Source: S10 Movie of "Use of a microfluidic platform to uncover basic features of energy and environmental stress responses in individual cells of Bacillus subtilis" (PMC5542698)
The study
The authors grow Bacillus subtilis in a microfluidic device with constant medium flow, switch to medium containing a stressor, and follow activity of the general stress sigma factor σB in single-cell lineages.

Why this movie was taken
It is one of a set in which cells with all four RsbR stressosome proteins receive different ethanol concentrations; here 4%. The strain is MTC1801, called wild-type (immotile hag A233V, blue-light sensor ytvA deleted). Greyscale is the GFP channel, showing mNeonGreen made from the stress-responsive PrsbV promoter, a reporter of σB activity. Six side channels of representative lineages stand side by side, mother cells toward the bottom, feeding/waste channel toward the top. Cells first grow without stressor; the "+4% ethanol" label marks its introduction, and ethanol then stays in the medium. One image every 10 min at about 37°C; printed clock in hours:minutes, 00:00 to 25:40. No scale bar.

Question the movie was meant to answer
Does reporter signal in individual cells change after 4% ethanol is introduced, and if so, when, how strongly and for how long?

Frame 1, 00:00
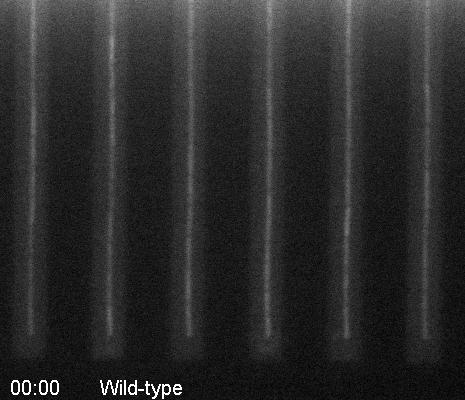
Each side channel holds a single file of *Bacillus subtilis* cells descended from a mother cell trapped at the closed end. Growth pushes daughters toward the feeding channel, where flow removes them, while fresh medium keeps conditions constant, so any later change can be tied to ethanol rather than to crowding or starvation.

From other work, unstressed cells keep σB inactive by binding it to the anti-sigma factor RsbW, while the stressosome (RsbR proteins with RsbS) holds RsbT captive. Stress frees RsbT, which activates the phosphatase RsbU; RsbU dephosphorylates RsbV, and RsbV draws RsbW off σB (PMC7522486). The reporter promoter, PrsbV, is itself a σB target, so mNeonGreen reports that release, with a lag for synthesis and maturation. Because the protein is stable, its signal falls mainly by growth dilution. The experiment asks whether 4% ethanol triggers a pulse or a sustained response.

The cells are now in the pre-stress state: no ethanol label is present, and five of the six files glow weakly and almost evenly from mother cell to channel mouth. The first file is about a third dimmer in its inner part than farther out, so its innermost cells may differ in health or focus. A few slightly brighter stretches, in the second and fifth lineages, suggest modest differences in basal expression. This floor probably combines leaky reporter expression with autofluorescence, which one frame cannot separate.

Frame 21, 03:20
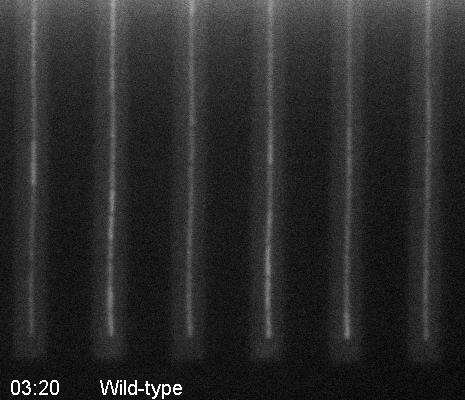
The cells remain unstressed, with no ethanol label yet, and most keep PrsbV reporter output near the floor while doubling about every 24 minutes. Against that quiet background, single cells brighten weakly and at different times in different lineages. The mother cell of the second file stood out near 02:10. By 02:50 its peak had softened while moderate signal extended farther along the file, as expected if a short bout of mNeonGreen synthesis is then shared among growing, dividing descendants. The fourth file shows a similar pattern: a bright cell near the closed end at 02:50, then a longer, moderately bright stretch at 03:20. Because these patches appear and fade, variable expression explains them better than autofluorescence. Chance release of a little σB from RsbW is a likely source, and the lack of synchrony argues against a shared signal from the medium. A true ethanol response should exceed this scatter and appear across files together.

Two files do not behave as simple growing chains. In the fifth, the inner cells leave the closed end empty from 01:20 to 01:50 and the file is back there by 02:00, so chains can slide bodily without any stress. In the first, the dim inner half hardly moves while cells in the same position in other files advance steadily; its cells are probably inert, and the lineage is being fed by growth of the cells outside them.

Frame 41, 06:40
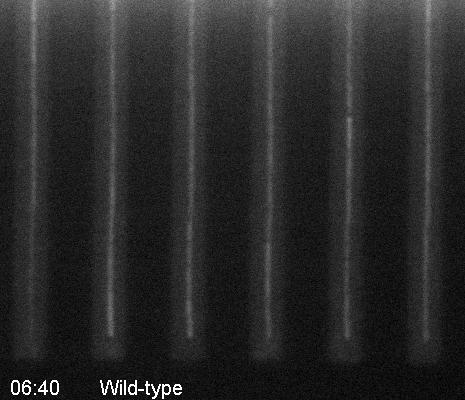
The cells are still unstressed, and σB output stays low, broken only by brief, scattered bouts of PrsbV expression. Around 03:50 short bright stretches were present in the third, fourth and fifth files, but by 04:30 none remained as bright. In the fourth file a dimmer stretch then lay nearer the channel mouth, as expected if growth, still doubling the cells about every 24 minutes, diluted stable mNeonGreen while pushing its carriers outward. Weaker patches followed in the sixth file at 04:20, the second at 05:30 and the fifth at 06:40. Such short, unsynchronised bouts still fit chance σB release or promoter noise, with no lasting rise in the population.

The sixth file abruptly leaves its closed end empty at 04:20 and fills it again by 04:40, so its cells slid out and back, or its mother was lost and replaced. Such gaps therefore arise without ethanol.

In the first file, the inner half stays fixed in place, with its outer edge hardly moving from about 00:50 to past 06:00, while its innermost cells fade to less than half their 02:00 signal. Cells that neither grow nor push their neighbours cannot dim by growth dilution, so these are probably dead or dying cells losing mNeonGreen, or lying out of focus, and they say little about what makes up the floor.

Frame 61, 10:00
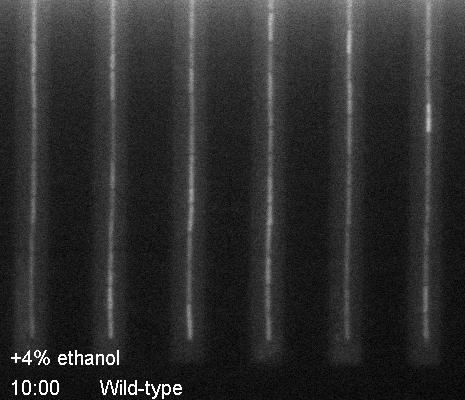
The cells have begun to respond to 4% ethanol. The label appears at 09:00, yet for 40 minutes PrsbV output stays at the floor and the cells keep doubling about every 24 minutes. At 09:50 a few cells in the third, fourth and sixth files brighten slightly, and by 10:00 reporter signal has risen by about a third overall, in all six files. This shared timing points to a common trigger rather than chance bouts.

Growth changes at the same moment: between 09:50 and 10:00 the files advance as if doubling every 32 minutes. Because growth and reporter change together, ethanol probably reached the channels only shortly before, so most of the hour since the label may be medium delivery rather than slow signalling. Ethanol probably makes stressosomes release RsbT, freeing σB through RsbU and RsbV, with mNeonGreen synthesis and maturation adding minutes. Slower dilution adds signal too, but too little in ten minutes to explain this rise. Uneven brightness suggests that cells differ in σB release or timing, and sharper focus may exaggerate cell boundaries.

In the first file, growing cells advance inward from about 06:50 and reach the closed end by 07:50, taking the place of the inert cells there. The lineage that meets ethanol is therefore descended from an outer cell.

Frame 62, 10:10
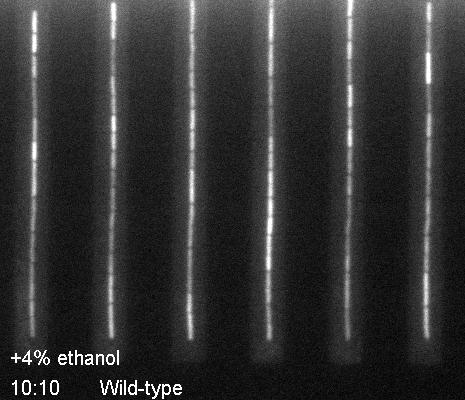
The cells' σB response to ethanol is now accelerating. In ten minutes PrsbV reporter signal has nearly doubled, rising in all six files well beyond the pre-stress scatter. The gain holds when the whole width of the cells is counted, so sharper focus cannot account for it.

The cells are still growing: a bright cell in the sixth file, probably the same one in both frames, has been pushed toward the mouth, and a bright stretch in the third has moved similarly. Each is roughly a quarter farther from the closed end, a doubling time near 32 minutes, slower than the 24 minutes before ethanol. Slower dilution could add only a few percent in ten minutes, so new mNeonGreen synthesis must be driving the rise.

Response strength differs between cells, changing abruptly at some cell boundaries. The brightest run lies mid-file in the fourth lineage, so a simple ethanol gradient from the mouth is unlikely. Bright neighbours are probably close relatives sharing inherited reporter or similar levels of RsbV, RsbW and σB, whose operon σB itself activates.

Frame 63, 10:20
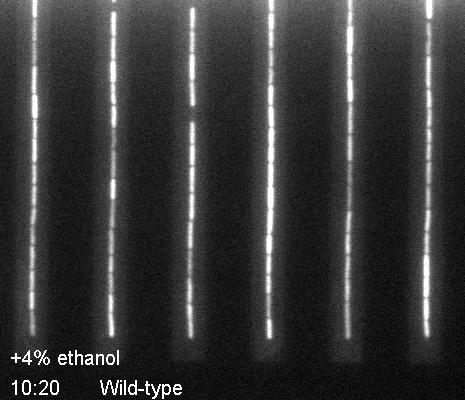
The σB response is still climbing, and more cells are joining it. PrsbV reporter signal has risen in all six files again, to more than three times its pre-stress level. In the fourth, the bright run has lengthened more than growth alone would predict, so moderately bright neighbours have probably risen to join it. In the second, a bright cell sits mid-file between dimmer relatives, where nothing at 10:10 stood out, which suggests that timing or strength of σB release differs even among close kin. About half of the fourth file now saturates the display, hiding further increases there.

Growth continues: bright cells in the first, fifth and sixth files, probably the same ones as before, lie about a fifth to a quarter farther from the closed end. That implies a doubling time of roughly 32 minutes, so ethanol has slowed growth from about 24 minutes without arresting it, and synthesis still outpaces dilution.

In the third file, a gap shorter than most cells has opened far from the closed end. The outer cells may have separated and slid mouthward, though a dead or non-fluorescent cell could occupy it.

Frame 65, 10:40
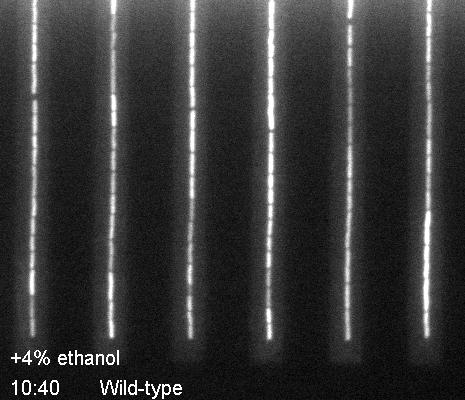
The σB response has stopped climbing: summed over the files, PrsbV signal was highest at 10:20–10:30 and is already slightly lower at 10:40. Bright cells have left all along, but those remaining are still growing. The second file's bright cell moved outward by nearly a quarter every ten minutes, and by 10:40 it appeared as two equally bright daughters. At that rate, cells making no more mNeonGreen would lose about a third of their signal in twenty minutes. Most keep much of their brightness, so σB is probably still driving PrsbV at a rate near that of dilution, though saturation, mainly in the fourth and sixth files, could mask small changes.

Strong and weak responders persist as heritable stretches. The sixth file's bright run has lengthened about as growth predicts, while dim stretches in the second and fifth files travelled outward without catching up. This makes delayed timing alone less likely; relatives probably share different levels of σB activation. The third file's gap was carried outward without lengthening and had left through the mouth by 10:40, arguing against a growing dark cell.

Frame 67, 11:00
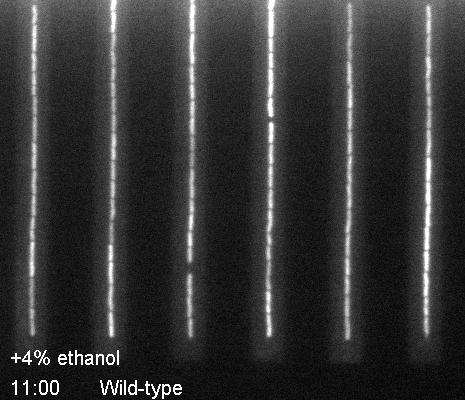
The cells' σB response has passed its peak and is beginning to subside although ethanol is still present. PrsbV reporter signal falls in most stretches, by about a tenth overall since the peak, though it stays about threefold above the pre-stress floor, so the plateau I suggested at 10:40 looks more like a brief turnover.

Growth slows again: the bright runs in the second and sixth files move about a fifth farther from the closed end every ten minutes, a doubling time near 39 minutes. At that rate, stopped synthesis would cost about 30% of the signal in twenty minutes, so mNeonGreen production has dropped below dilution but has probably not ceased. Patches in the second and sixth files remain bright, as inherited differences would predict.

The pathway is probably resetting. From other work, the phosphatase RsbX, made from σB's own operon, lets stressosomes recapture RsbT (PMC7522486), while models of the core circuit of σB, RsbW and RsbV can end a pulse even with upstream phosphatase held constant (PMC10431680). The reporter cannot tell these apart.

A second gap has opened in the third file, this time close to the closed end, at 10:50, and is carried outward by 11:00; separation or a dark cell could explain it.

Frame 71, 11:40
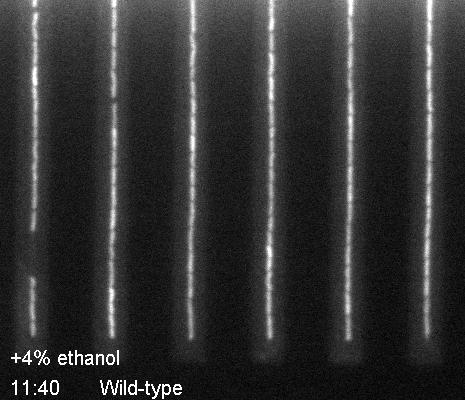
The σB response keeps subsiding with ethanol still present, but it is not switching off evenly. The brightest PrsbV run, in the sixth file, has faded into moderate, more uniform signal, and the strong contrasts along the files have softened. Growth continues: the outer edge of the second file's bright run is a little over twice as far from the closed end as at 11:00, a doubling time of 35–40 minutes. Without new synthesis, mNeonGreen would fall by roughly half, yet the files together lose only about a tenth, so synthesis continues at a rate not far below dilution. Cells near the closed end of the second and fourth files still stand out, suggesting stronger remaining σB activity there.

The gap that opened near the third file's closed end moved outward, narrowed and had closed by 11:30, supporting separated cells over a dead one. In the first file a gap several cells long opened between 11:30 and 11:40; the outer chain probably detached and slid mouthward, though lysis cannot be excluded.

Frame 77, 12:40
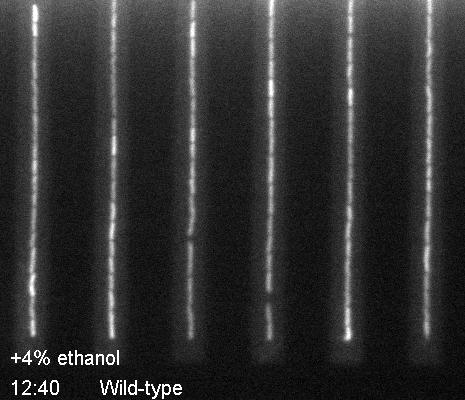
The σB response has passed from a shared pulse to a lower state in which individual cells differ in their timing. With ethanol still present, overall PrsbV signal falls ever more slowly and by 12:20–12:40 is almost level at about two and a half times the pre-stress floor, so the cells are not returning to their unstressed output. Slower growth, doubling in about 42 minutes rather than 24, could raise a constant basal output up to about 1.8-fold by reducing dilution; the rest suggests continuing σB activity.

Isolated cells stand out above this level. The fifth file's mother cell brightens from about 12:00, becomes conspicuous by 12:20 and stays bright, and inner cells of the first and second files rise by 12:40, so these have probably begun new bouts of σB release. The fourth file's bright patch moves about 2.8 times farther from the closed end between 11:40 and 12:30 without losing brightness, so it must be making new mNeonGreen. Stressosomes may still release RsbT stochastically under ethanol, but these bouts resemble the pre-stress ones relative to their surroundings, so a lasting increase in their frequency is not yet established.

The first file's gap closed by 12:00 as the outer chain slid back and the inner cells grew, favouring separation over lysis.

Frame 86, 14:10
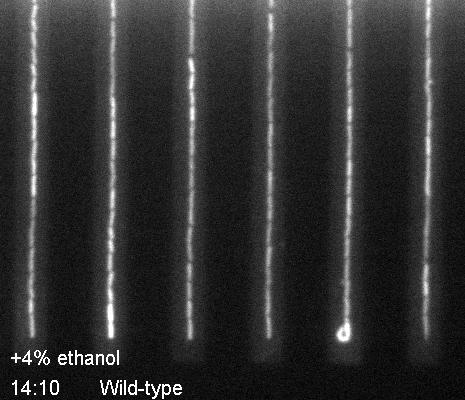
Under continuing ethanol the σB response remains asynchronous, with renewed PrsbV activity in some lineages and little in others. The second file's mother cell gains about a quarter more signal between 12:40 and 13:00 and is still bright at 14:10, while nearby cells also brighten. The first file develops a long bright run, and the fourth stays comparatively dim. Boundaries in the second and third files move outward 1.6–1.7-fold between 13:40 and 14:10, a doubling time near 40 minutes, so prolonged brightness there probably needs continued mNeonGreen synthesis. The lack of synchrony favours cell-specific RsbT release over a second shared pulse.

The fifth file's mother cell changes shape: a small foot at its end is visible by 12:50, and by 13:40–13:50 it has become a loop, which enlarges through 14:10. Because cytoplasmic mNeonGreen surrounds a dark centre, the cell has probably curled up as it grew against the closed end, although swelling from wall damage is possible. Its brightness may therefore partly reflect folded cytoplasm, damage or slow dilution, weakening my earlier reading of a simple new σB bout.

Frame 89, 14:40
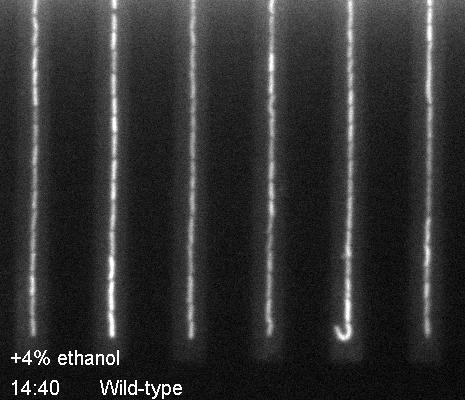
The lineages continue their asynchronous σB activity under ethanol, each on its own schedule. The third file's bright cells are carried out by growth, leaving low, even PrsbV signal, while the previously dim fourth file gains moderately bright stretches by 14:30. The second file's mother-cell region stays bright, but its peak softens as the signal spans several cells, so new mNeonGreen synthesis there is probably slowing toward or below the dilution rate. Bright-stretch boundaries in the first and sixth files move outward about 1.6-fold in thirty minutes, so doubling time remains near 40 minutes.

The fifth file's curled mother cell uncurls: its loop persists at 14:20 but is a J-shaped hook by 14:30, with bright cytoplasm extending straight up the channel. It probably lengthened until its outer part slid into the file, perhaps after dividing, though no septum is clear. This makes the swelling I considered unlikely. The hook is also dimmer than the loop, so overlapping or crowded cytoplasm probably exaggerated the mother cell's earlier brightness.

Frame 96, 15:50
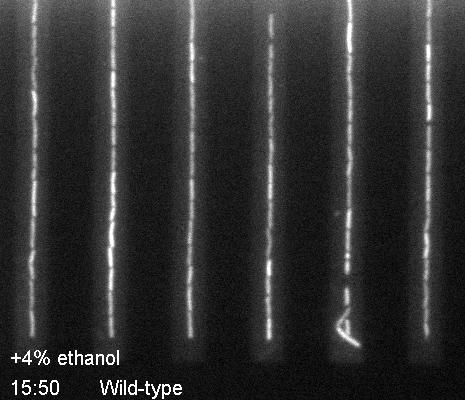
The lineages stay in asynchronous σB activity under ethanol, with bouts starting and ending in different cells and no second shared pulse. The fourth file's mother cell brightens from about 15:30, so it has probably begun new mNeonGreen synthesis. In the second file, by contrast, the mother cell has dimmed while its brighter descendants have moved outward, as expected if reporter synthesis slowed there and growth diluted what remained.

The fifth file's hook has become straight rods meeting at sharp angles, with one lying across the closed end. This supports division of the curled mother cell, followed by buckling of its descendants as they pushed against the wall and one another. Just above them, beside an unusually short fluorescent cell, gaps appear by 15:40. Ten minutes later the short cell has joined its outer neighbours and the gap lies on its inner side, so loosely attached cells are sliding apart; a dying cell is possible but less likely.

Farther out in that file, a very bright cell lengthens by only about a fifth from 15:20 to 15:50, when others would grow by more than half. Slow growth may therefore be concentrating its reporter, so its brightness need not mean strong σB release.

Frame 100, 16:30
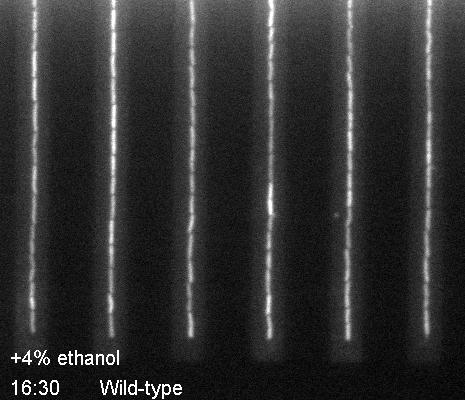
Growth frees the fifth lineage from its tangle. By 16:00 its bent and crossed rods form a straight file reaching the closed end, and the gap above them has closed as fluorescent cells filled it. Separation therefore explains the gap better than a dead cell. By 16:30 these descendants show moderate, fairly even PrsbV signal and ordinary rod shape, making lasting damage in the curled mother cell unlikely.

The other lineages continue asynchronous σB activity under ethanol. A bright cell in the fourth file roughly doubles in length and in distance from the closed end over forty minutes, matching the earlier growth estimate. Dilution alone should halve its mNeonGreen, yet it stays conspicuous, so σB is probably still driving synthesis, unless display saturation hides the loss. Below it, the fourth file's mother cell softens while an adjacent relative remains brighter. The second file's bright run spreads outward and dims, as expected from dilution with reduced synthesis. No second shared pulse appears.

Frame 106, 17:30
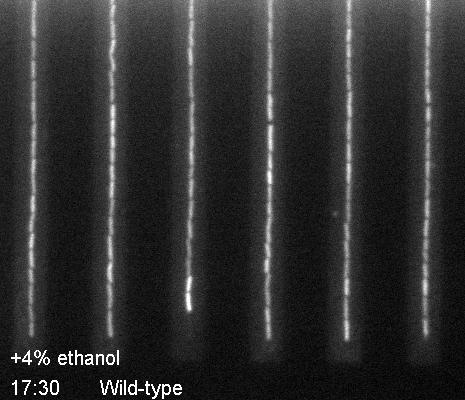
The third lineage has probably lost its mother cell. The cell beside her brightens strongly by 17:00, and growth carries it outward as the bright stretch lengthens to 17:20. The dimmer mother is still at the closed end then, but by 17:30 her place has gone dark, with about a tenth of her former signal. The bright stretch has hardly moved, so outward sliding, which explained earlier gaps, does not fit. She more likely lysed and spilled her mNeonGreen, although focus loss is possible. Ethanol may have weakened her envelope, but one event cannot show cause, and inert cells already lay at the first file's closed end before ethanol; nor can it show that low σB made her vulnerable. Her neighbour's rise began well before her disappearance, so her loss did not trigger it; a cell-specific σB bout is likely.

The other lineages keep growing with asynchronous PrsbV activity. The fourth file's brightest run doubled its distance from the closed end in forty minutes and had left by 17:30. Its later stretches hold moderate signal despite such growth, suggesting continued reporter synthesis.

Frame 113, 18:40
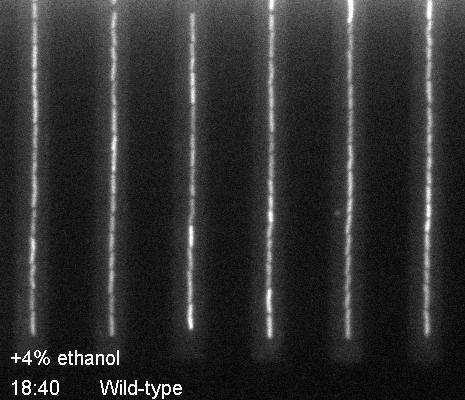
The third lineage keeps growing after losing its mother cell, now led by the cell beside her. From the file's inner end, the outer edge of its bright stretch roughly triples in distance by 18:40, a doubling time near 43 minutes. The inner end stayed put until 18:30, then the whole file slid inward and nearly filled the vacancy. When other files left their closed ends empty before ethanol, they refilled them within 20–40 minutes, so an empty space should have closed sooner than this. A non-fluorescent remnant of the mother probably held it, then collapsed or was squeezed aside, though friction could also have held the file back. Either way, loss of her mNeonGreen fits lysis better than focus loss.

Her descendants dim as they multiply, yet the innermost cell remains bright, so σB probably still drives some synthesis there. A cell next to the fourth file's mother brightens by 18:30, while bright cells farther out in the fifth and sixth are carried toward the mouth. σB activity under ethanol thus remains asynchronous, without a second shared pulse.

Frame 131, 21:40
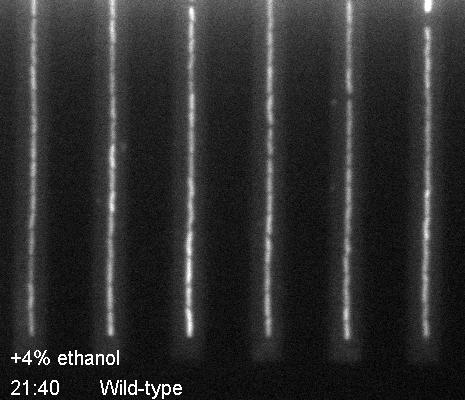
The lineages remain in steady growth under ethanol with asynchronous σB activity, still without a second shared pulse. Bright-stretch edges in the first, second and third files move outward about 1.6–1.75-fold in half an hour, so doubling time is still roughly 40–45 minutes.

The third lineage's new mother cell reaches the closed end by 19:10 and founds the most persistent bright region of this interval. She is very bright at 19:40, softens by 20:40 while a relative beside her stands out, and a long bright run occupies that end by 21:40. Growth alone should have diluted its starting mNeonGreen about twentyfold, so σB has probably kept driving PrsbV or restarted repeatedly. Inherited differences in σB regulators could sustain this; lingering damage is possible, though her descendants grow normally.

Elsewhere, the second file's inner cells brighten by 21:10 and are carried outward, the fifth's mother cell brightens at 21:10, and the fourth's earlier bout fades to even signal.

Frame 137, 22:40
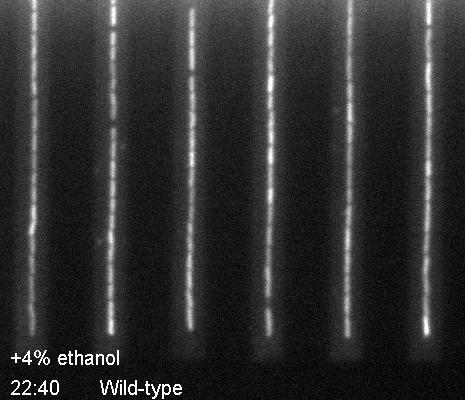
The lineages still make asynchronous bouts of σB activity under continuing ethanol, and the third file's long-lasting bout is now winding down. Its bright run at the closed end spreads outward and softens, and by 22:40 the mother cell is only moderately bright. mNeonGreen synthesis there has probably fallen below dilution, so a persistent inherited high-σB state looks less likely than repeated or prolonged bouts.

Other cells switch on as this lineage fades. The sixth file's mother cell brightens from about 22:20 and is conspicuous by 22:30, while the second's rises more modestly. Mid-file relatives in the fourth brighten by 22:10 and stay bright while carried outward. The first file's bright-stretch edge moves about 2.6 times farther out in an hour, a doubling time near 44 minutes, so if the fourth grows similarly, its cells must be outpacing dilution.

A compact bright spot beside the fourth's mother cell at 22:10 gives way to a narrow gap, perhaps overlapping poles separating, though loss of a short cell is possible.

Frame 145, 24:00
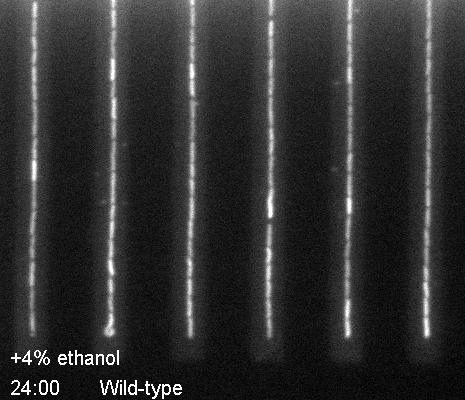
The lineages continue asynchronous σB bouts under ethanol, still with no second shared pulse. The fifth file's mother cell is bright by 23:10 and remains so, which at this growth rate requires continued mNeonGreen synthesis. The sixth file's mother-cell bout is also sustained: she dims only slightly by 23:50 and recovers by 24:00, while the bright zone spreads from one cell to several, about as fast as growth. Nearly three-fold growth in the hour without lasting loss of brightness means that σB keeps driving PrsbV in her and her new descendants. Two bright cells in the third file are carried outward, leaving more even signal behind.

In the fourth file, the gap beside the mother cell moves nearly fourfold farther out in 80 minutes, so doubling time is still about 40 minutes. It stays open until 23:30, then narrows, which suggests separated cells sliding in the channel, although a dead cell remains possible. The cell just outside it brightens from about 23:30, probably a new σB bout, though injury could contribute.

The second file's mother cell curls into a hook by 23:20 and then a small loop. As in the fifth file earlier, growth against the closed end probably bent it, so its local brightness may partly reflect folded cytoplasm.

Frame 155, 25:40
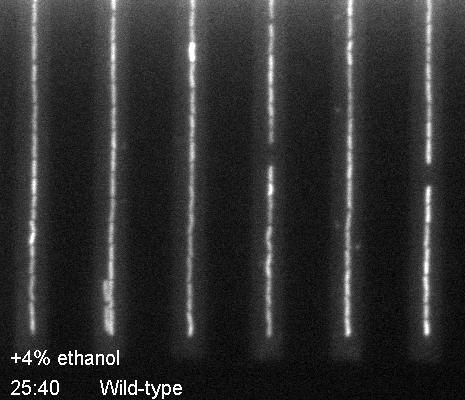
The lineages end the movie still growing in 4% ethanol, with asynchronous σB bouts and no second shared pulse. Ethanol thus gave one synchronous PrsbV pulse, rising by 10:00 and subsiding by 11:00. Signal then never returned to the floor: from 12:40 to now it has held at about two and a half to nearly three times the pre-stress level. Relative to that higher level, cells differ about as much as before ethanol, so the bouts may be larger in absolute terms without being more frequent. The sixth file's inner run stays bright while lengthening, so synthesis continues there, whereas the fifth's mother cell softens after 24:50. A bright third-file lineage moves about threefold farther out from 24:30 to 25:40 without obvious dimming, so it too probably keeps making mNeonGreen, though overlapping cells may exaggerate its final width and brightness.

The second file's curled mother cell opens into a larger ring by 24:30, then grows into two strands lying abreast by 25:40. Unlike the fifth's, its descendants probably stayed folded back beside the file; swelling is unlikely.

In the last ten minutes, gaps open in the fourth and sixth files. The outer chains probably slid mouthward, as chains did before ethanol, though cell loss is possible.

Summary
Unstressed *Bacillus subtilis* is known from other work to hold σB inactive on RsbW. Stressosomes that release RsbT activate RsbU, which dephosphorylates RsbV; RsbV then frees σB. PrsbV-driven mNeonGreen reports this with a delay, and growth dilutes the stable protein.

Before ethanol, the cells glowed weakly, with brief, unsynchronised bouts of expression, and doubled about every 24 minutes. Ethanol was marked at 09:00. Signal and growth rate both began to change only at 09:50–10:00, so ethanol probably reached the cells shortly before. All six lineages climbed steeply to 10:20, peaked at 10:20–10:30 and dimmed thereafter. Doubling time lengthened to about 32 minutes during the rise and 40–45 minutes from about 12:20. Synthesis first outpaced dilution and then fell below it, probably as stressosomes recaptured RsbT or RsbW recaptured σB. From 12:40 to 25:40 the signal held near 2.6 times the pre-stress floor, while individual lineages brightened and faded on their own schedules. No second shared pulse appeared.

Mother cells curled in the fifth lineage (12:50–14:30) and the second (from 23:20). The third lineage's mother disappeared by 17:30, probably by lysis, yet her neighbour's descendants kept growing. Cell loss is not peculiar to ethanol: inert cells filled the first file's inner half for more than six unstressed hours.

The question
Yes: 4% ethanol triggers one strong, synchronous reporter pulse, followed by a lower but sustained elevation with asynchronous bouts. The rise is clear about 60 minutes after the label, much of which may be medium delivery, and peaks 20–30 minutes later at no less than 3.5 times the floor. In other microfluidic work σB peaks about 30 minutes after exposure and the ethanol response does not quite return to baseline (PMC9765535). Here the pulse decays until about 12:40 but only partway. Frame 00:00 shows the unstressed floor and 10:20 the pulse in all six lineages. Frames 14:10, 17:30 and 25:40 show most cells dimmer than at 10:20 but well above the 00:00 floor.

Companion movies support the cause: with 2% ethanol the wild type gives a similar pulse that returns nearly to the floor by 12:00, cells lacking RsbU show no such pulse, and a DMSO vehicle gives no rise. Display saturation hides the true peak, fold changes assume a linear display, and mNeonGreen outlasts σB activity. Six chosen lineages do not show that later bouts are more frequent; relative to the level around them, bright cells are about as common as before ethanol.

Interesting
1. Neighbouring cells often responded alike, and strong and weak stretches persisted as they grew outward (10:10–11:00). Relatives may share levels of RsbV, RsbW or σB, as well as inherited mNeonGreen. The pattern is clear; its cause is uncertain. Tracking pedigrees and comparing synthesis rates between kin and non-kin, with a second-colour constitutive reporter, would separate these.

2. Part of the lasting elevation may be slower dilution rather than σB activity. Doubling time rose from about 24 to 43 minutes, which alone would raise a constant output about 1.8-fold, against 2.6-fold seen. Cells lacking RsbU in 2% ethanol rose slowly by about 1.4-fold as their doubling time lengthened from about 23 to 30 minutes, as this predicts. Confidence is good for the slowing and moderate for its share. Synthesis rates corrected for growth, in RsbU-deficient cells at 4% ethanol, would test it.

3. Two mother cells curled, then yielded growing descendants (14:10, 25:40), and one did so in the 2% movie. Confinement against the closed end probably bent them; delayed division or ethanol-altered walls could contribute. Confidence is moderate for bending, low for ethanol's role. Membrane and septum labels, with and without ethanol, would distinguish these.

